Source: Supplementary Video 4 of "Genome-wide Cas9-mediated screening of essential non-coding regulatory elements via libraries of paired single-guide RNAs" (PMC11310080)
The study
The authors use Cas9 with pairs of guide RNAs to delete non-coding regulatory elements in human cells and test what these elements do. One of them is an ultra-conserved element in the PAX6 region, called PAX6_Tarzan (PAX6_Ta).

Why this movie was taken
To look at human embryonic stem cells lacking PAX6_Ta after they were put through a cardiomyocyte differentiation protocol. The cells are a bulk-edited population (not a single clone) of the NKX2-5 eGFP/w reporter line, in which GFP reports the cardiac gene NKX2-5. This is the brightfield view, a single grey panel, so GFP is not shown; separate videos show the GFP channel and the unedited parental cells. The day of differentiation, frame interval, playback speed and scale are not given for this movie, and no clock or scale bar is evident in the two frames checked. Small blue specks in the frames are not explained.

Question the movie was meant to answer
Do cells in this culture move or beat, and if so, where and with what pattern over time?

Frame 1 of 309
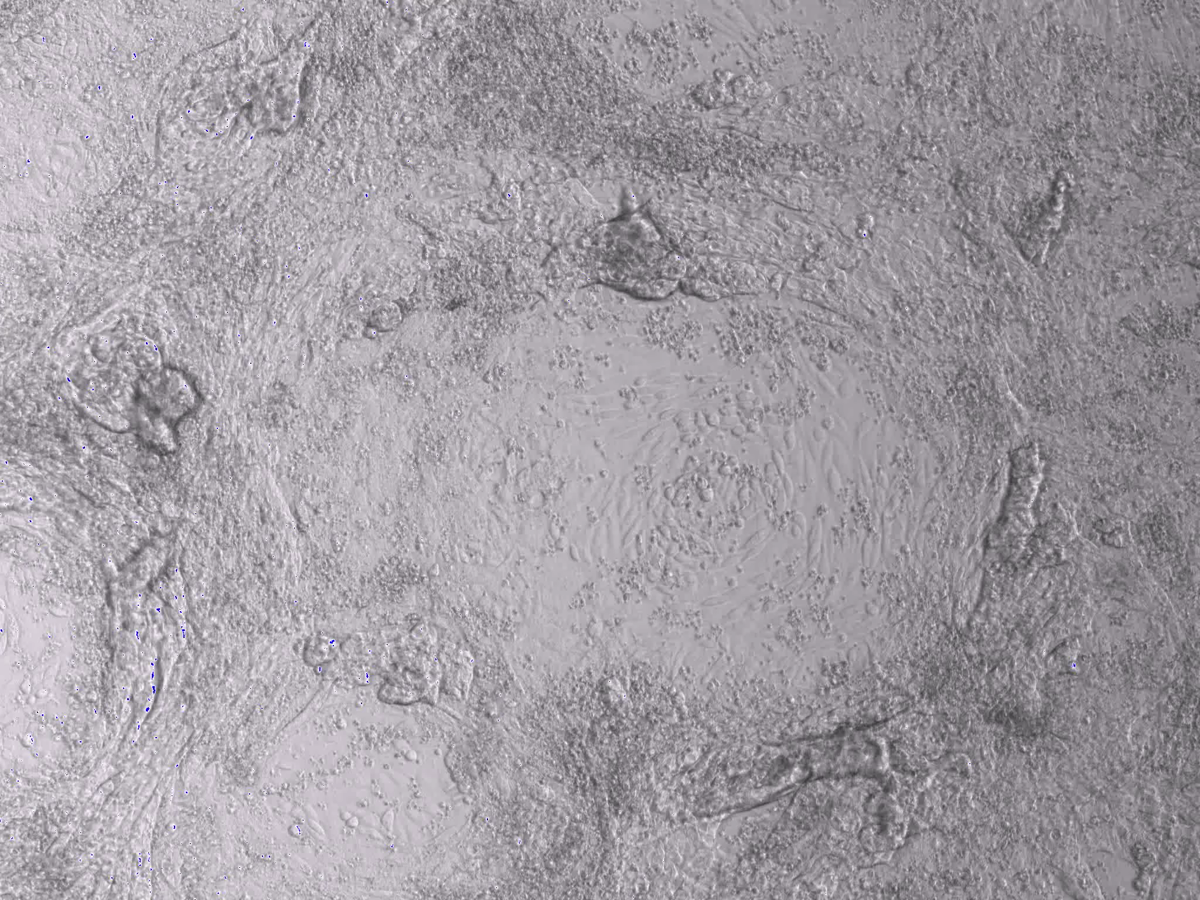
These PAX6_Ta-deleted human embryonic stem cells have been through a cardiac protocol and now form a mixed, multilayered culture rather than a uniform muscle sheet. Flat, spindle-shaped cells lie side by side and swirl around a thin central clearing; they look like fibroblast-like or other mesenchymal stroma, though brightfield cannot assign identity. Around that clearing the culture thickens into dense ridges and compact, sharp-edged clumps, some drawn out into strands. In the paper's separate GFP recording of this same field, these clumps carry the NKX2-5 reporter while the swirling cells stay at background, so the clumps contain cells that have switched on an early cardiac gene. Many small round bodies sit on top, probably dead or detached cells, which are common after differentiation.

In cardiomyocytes generally, an action potential admits calcium, the sarcoplasmic reticulum releases more, and myosin pulls on actin in the sarcomeres; gap junctions spread the excitation so that connected cells shorten together. Spontaneous beating therefore tests the whole chain, from pacemaking to contractile machinery, whereas NKX2-5 reports only entry into the cardiac programme. The deletion was made in bulk, so cells may carry different edits, and any beating could be patchy.

A single frame cannot show contraction. The reporter-positive clumps are where it should be looked for first, and rhythmic, recoiling displacement would be the telling sign.

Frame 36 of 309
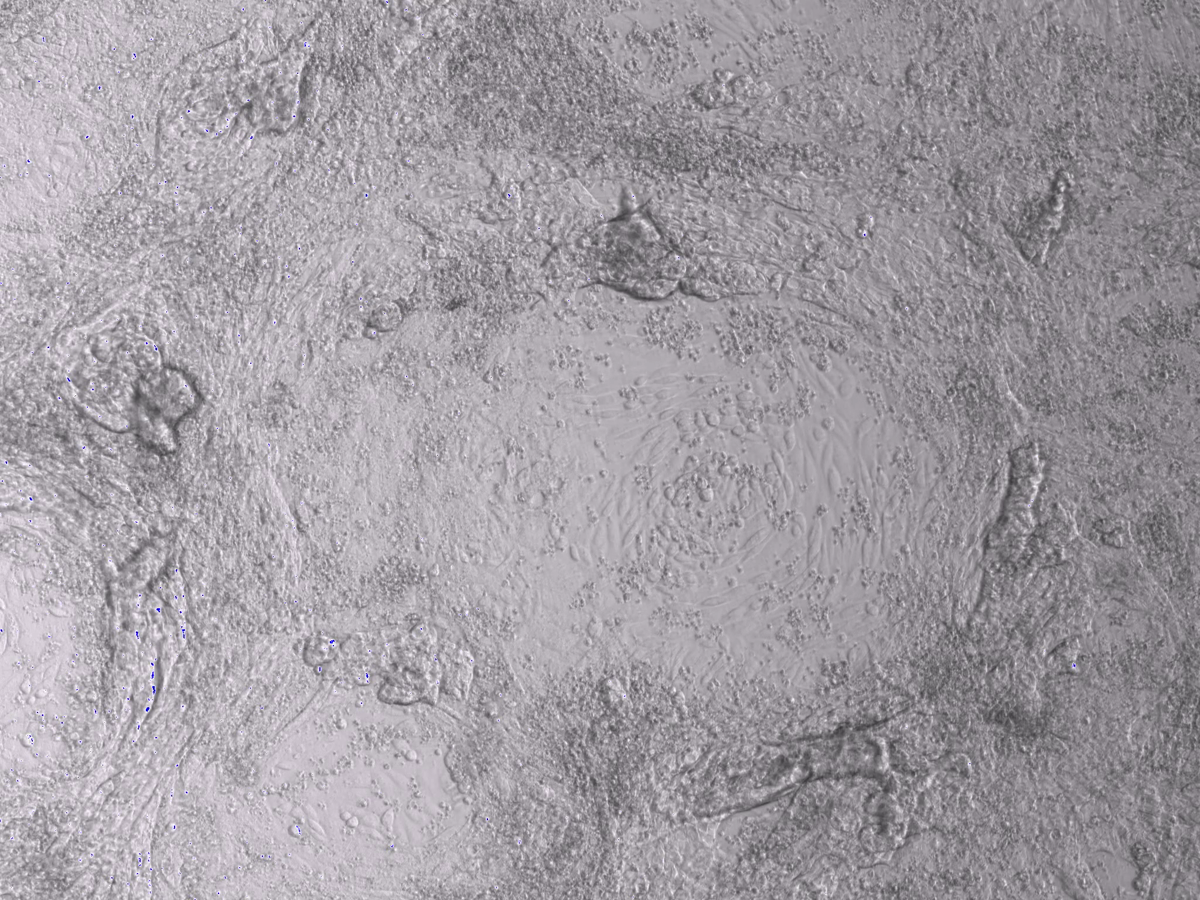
The culture stays mechanically quiet over this stretch: in none of these 36 frames does a clump, ridge or strand shorten and recoil, and the spindle-shaped cells around the clearing keep their positions. The loose round bodies also stay put, though a beating patch underneath or beside them would be expected to jostle them. The strands therefore look held under steady tension, probably from non-muscle actomyosin and matrix, which needs no cardiac excitation.

The paper's unedited parental culture shows what beating looks like in brightfield: its sheet and the edges of its gaps swing back and forth rhythmically, repeating about every 68 frames. If both movies were taken at a similar rate, which is not stated, this stretch covers about half such a cycle, and the parental sheet would already have moved plainly. The quiet does not show that cardiomyocytes are absent, since the clumps carry the NKX2-5 reporter in the separate GFP recording; their cells may lack working sarcomeres or pacemaking, be quiescent, or twitch too weakly to move the tissue.

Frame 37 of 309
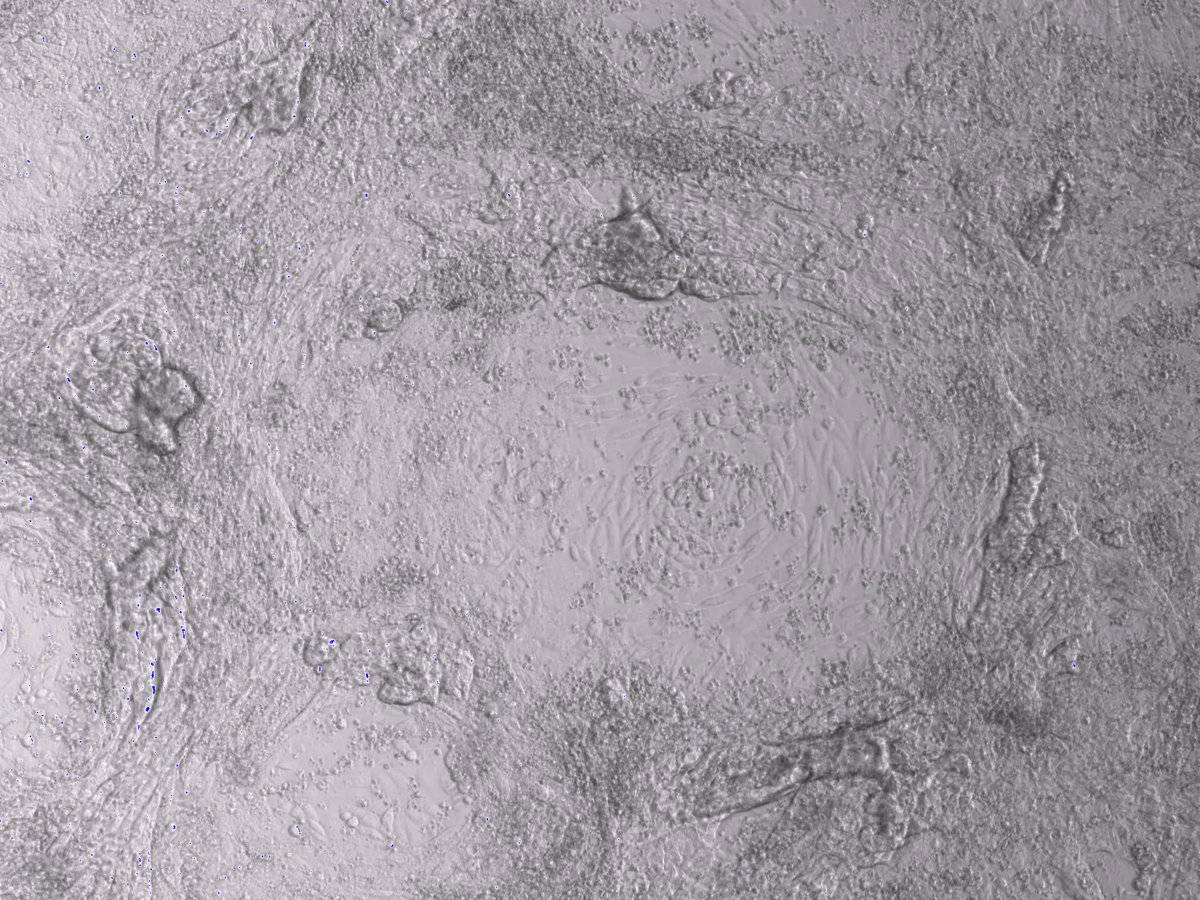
The culture did not visibly change over this single-frame step. The compact clumps beside the clearing keep their outlines, the strand running between them neither shortens nor slackens, and the neighbouring spindle-shaped cells and loose round bodies hold their places. A contraction wave passing through coupled cardiomyocytes would be expected to tug on these attached neighbours, so no beat large enough to see was under way in this part of the culture between these two moments.

One adjacent pair adds only a little to the earlier stillness. If the frames are closely spaced, both could fall in the relaxed phase between beats, and weak twitches would still be missed. The steady clumps fit tissue held under constant tension, probably by non-muscle actomyosin, but they do not tell us whether the cells lack cardiac machinery or are simply at rest.

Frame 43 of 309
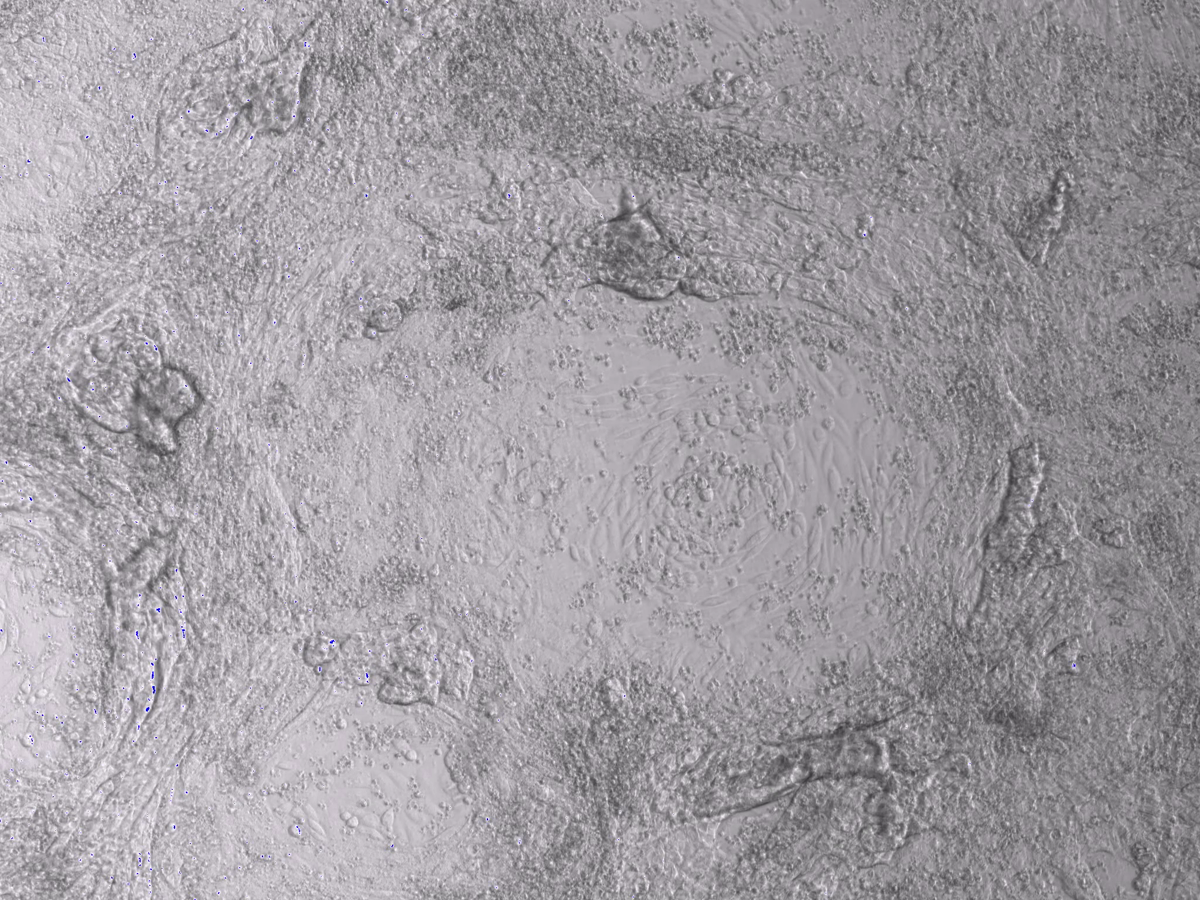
The culture remains mechanically at rest: across seven consecutive frames no clump, ridge or strand shortens and recoils, and the spindle-shaped cells between them are not tugged. The fibrous bundle running down from the paired clumps keeps its curvature, and the aggregate beside the lower clearing keeps its outline, so neither a shared contraction nor an isolated local twitch is visible.

The run is short, and could in principle be a pause between slow beats. In the beating parental culture, however, no seven-frame stretch is still: some part of the sheet is always shortening or recoiling. Here the tissue moves less than a twentieth as far, so if the two movies share a similar frame rate, this field lacks even the relaxation phase of such a rhythm. The bundle and the aggregate both carry the NKX2-5 reporter in the separate GFP recording, so cells that entered the cardiac programme are present and at rest. Whether they lack sarcomeres, excitation or pacemaking cannot be told from stillness in brightfield.

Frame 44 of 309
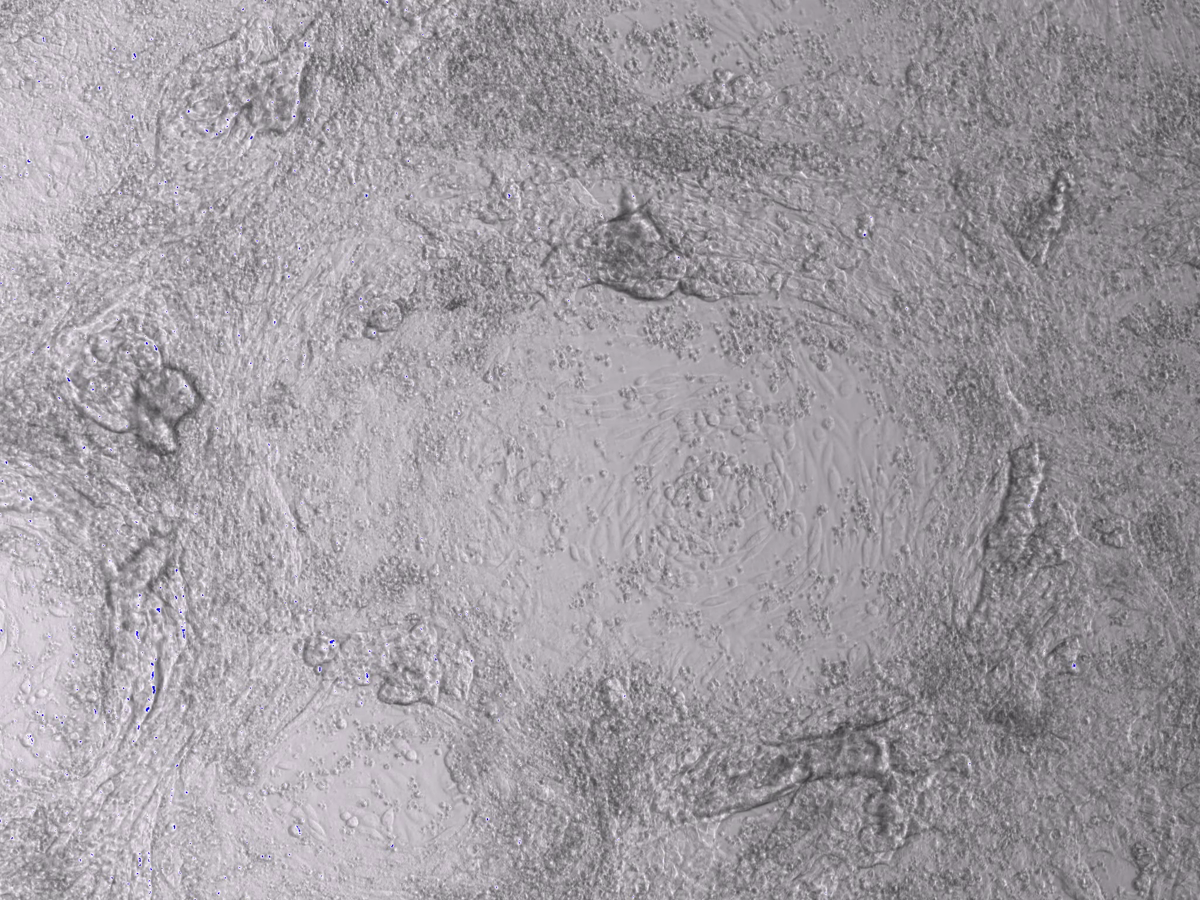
The culture stays mechanically quiet through this one-frame step. In the region to the side of the central clearing, the upright clump and the elongated aggregate below it keep their outlines and spacing. The pale fibrous strand leading to the aggregate neither tightens nor slackens, and the spindle-shaped cells at the clearing's edge are not drawn toward either structure. If cardiomyocytes in one clump had fired and shortened, attached cells and strands should have been pulled toward it, and no such pull is visible.

This extends the still run by one frame and leaves the interpretation unchanged: these structures are probably held by steady stromal tension, while a pause between slow beats, or twitches too small to resolve, remain possible.

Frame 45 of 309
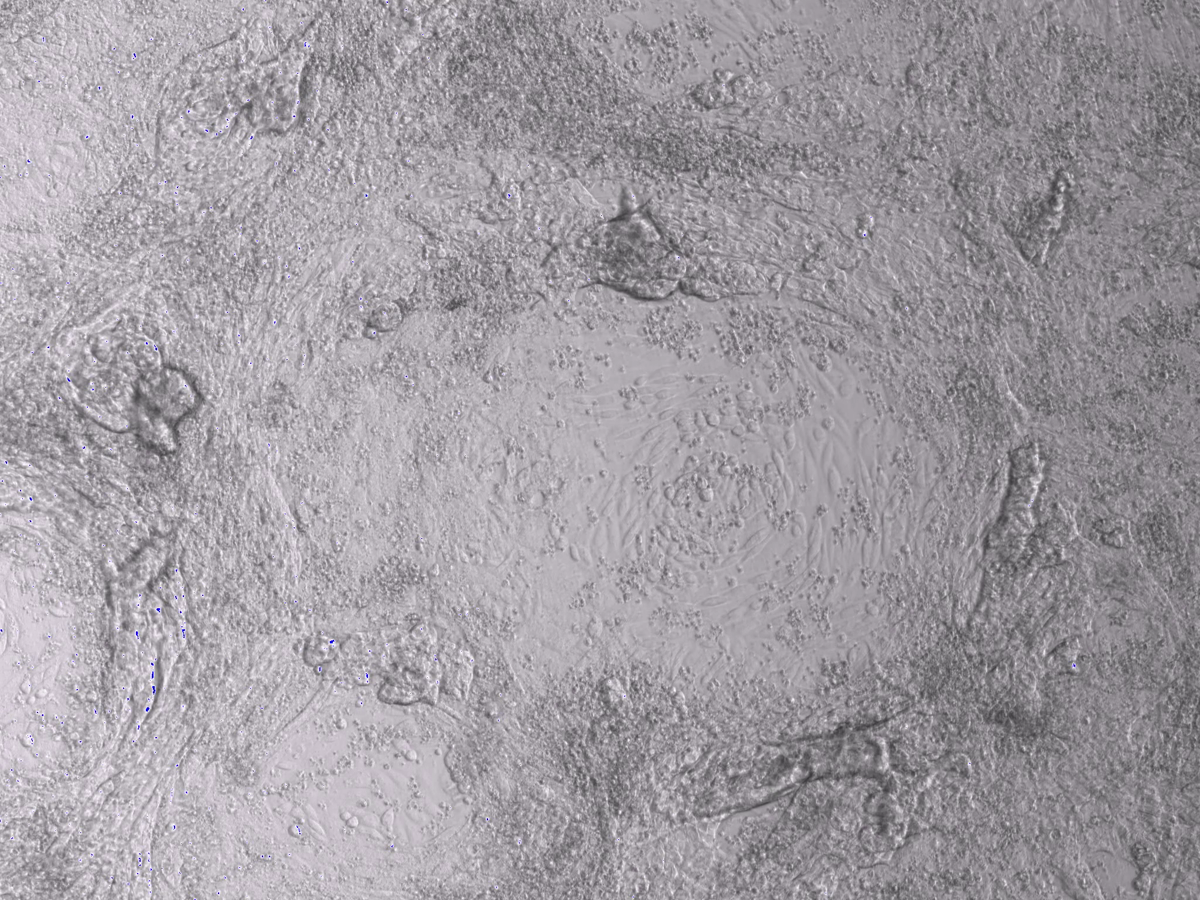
The culture did not visibly move over this one-frame step. The upright clump and the elongated aggregate beside the clearing keep their shape and spacing. The pale strand above the aggregate stays equally taut, and the spindle-shaped cells and loose round bodies nearby hold their places. Cardiomyocytes firing in either aggregate would be expected to pull on this attached tissue, so no contraction large enough to see began here.

The quiet run is now one frame longer, which fits structures held under steady tension, probably by stromal actomyosin and matrix. It adds little about cardiac identity: the frame interval is unknown, so the culture could still be between slow beats, and very weak twitches would go unseen.

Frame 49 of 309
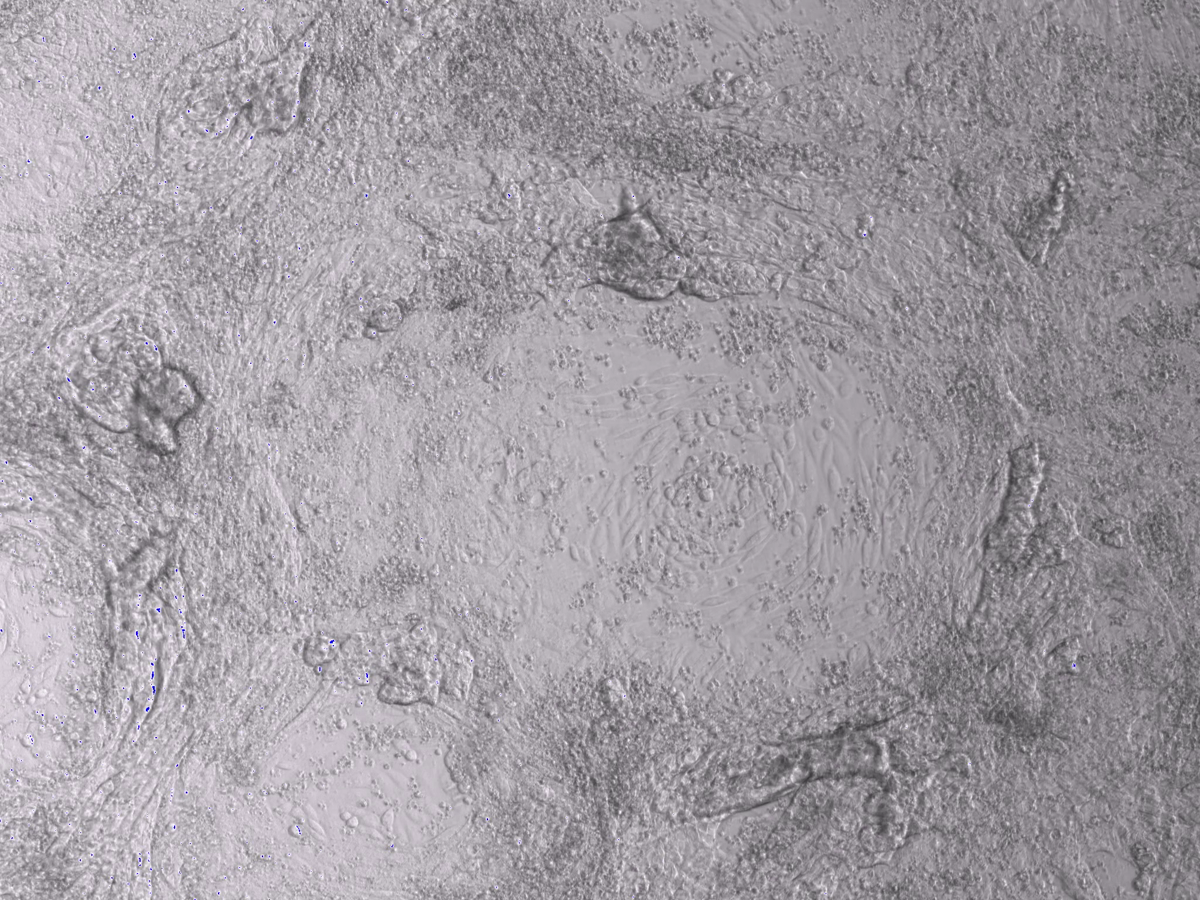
The culture stays mechanically quiet. The elongated clump at the edge of the clearing keeps its length and its distance from the branched aggregate below it in every frame, and the spindle-shaped cells running alongside are neither drawn in nor released. These cells are aligned along the clump's long axis, so shortening of the clump should have dragged them with it. Their unchanged spacing argues against both a contraction and a lasting shift in tension here.

Both structures carry the NKX2-5 reporter in the separate GFP recording, so this is stillness in cells that have entered the cardiac programme, not only in stroma. The preserved shape fits tissue whose steady pull is balanced by its attachments, probably through non-muscle actomyosin and matrix, with cardiomyocytes that are resting, lack pacemaking or have not built working sarcomeres.

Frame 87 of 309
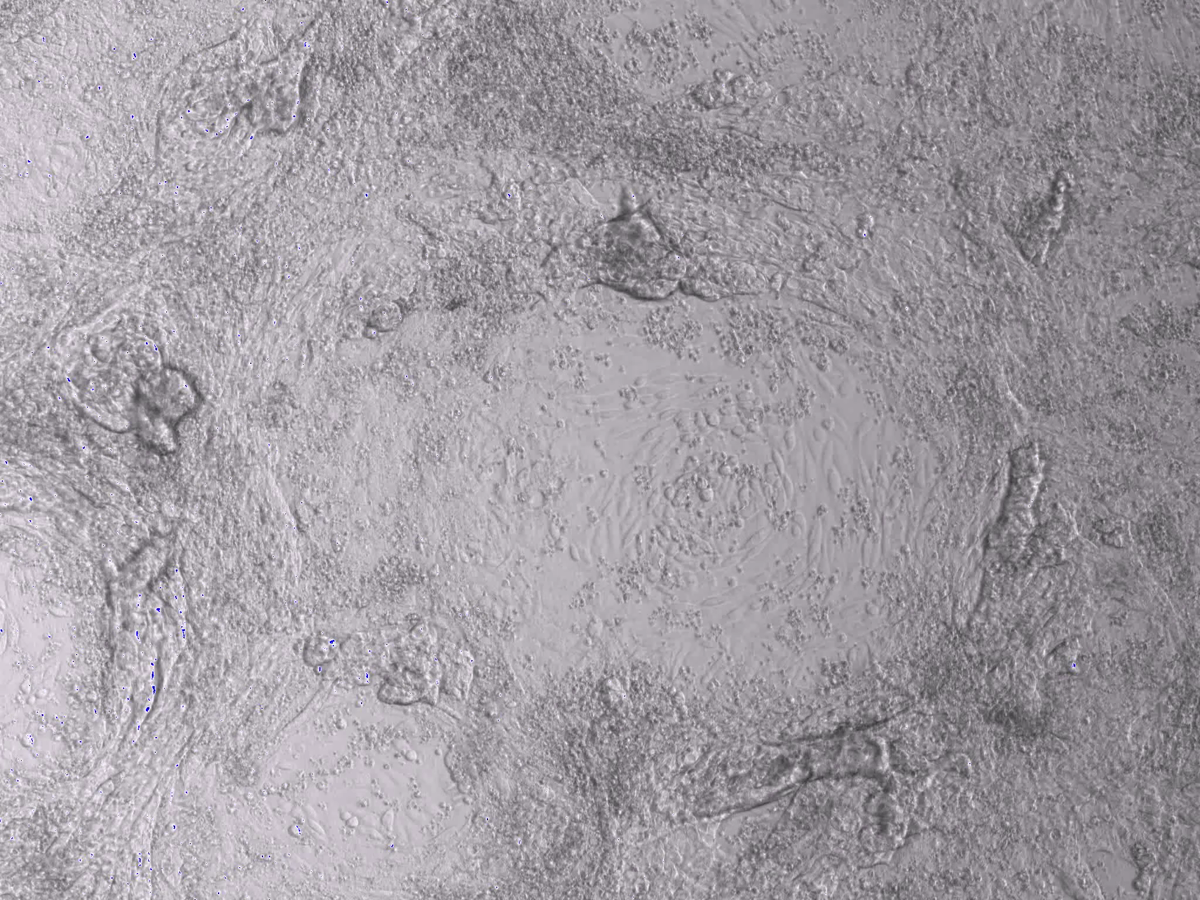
The culture stays mechanically quiet over this longer stretch of 38 frames. The elongated clump beside the clearing, the fan of spindle-shaped cells at its lower end and the branched aggregate below keep their shapes and spacing in every frame. The paired clumps and the peaked clump across the clearing also hold still, so neither a local twitch nor a coordinated pull across the tissue is evident.

The culture has now been still for 87 frames, longer than one full 68-frame cycle of the beating parental sheet. If the two movies were recorded at a similar rate, a rhythm like the parental one is absent here, although a much slower one could still be missed. The clumps and strands show no detectable remodelling and the cells do not visibly migrate, so non-muscle actomyosin and matrix are probably holding a steady balance of tension. Cells carrying the NKX2-5 reporter are evidently present in the clumps, to judge from the separate GFP recording; why they rest remains open.

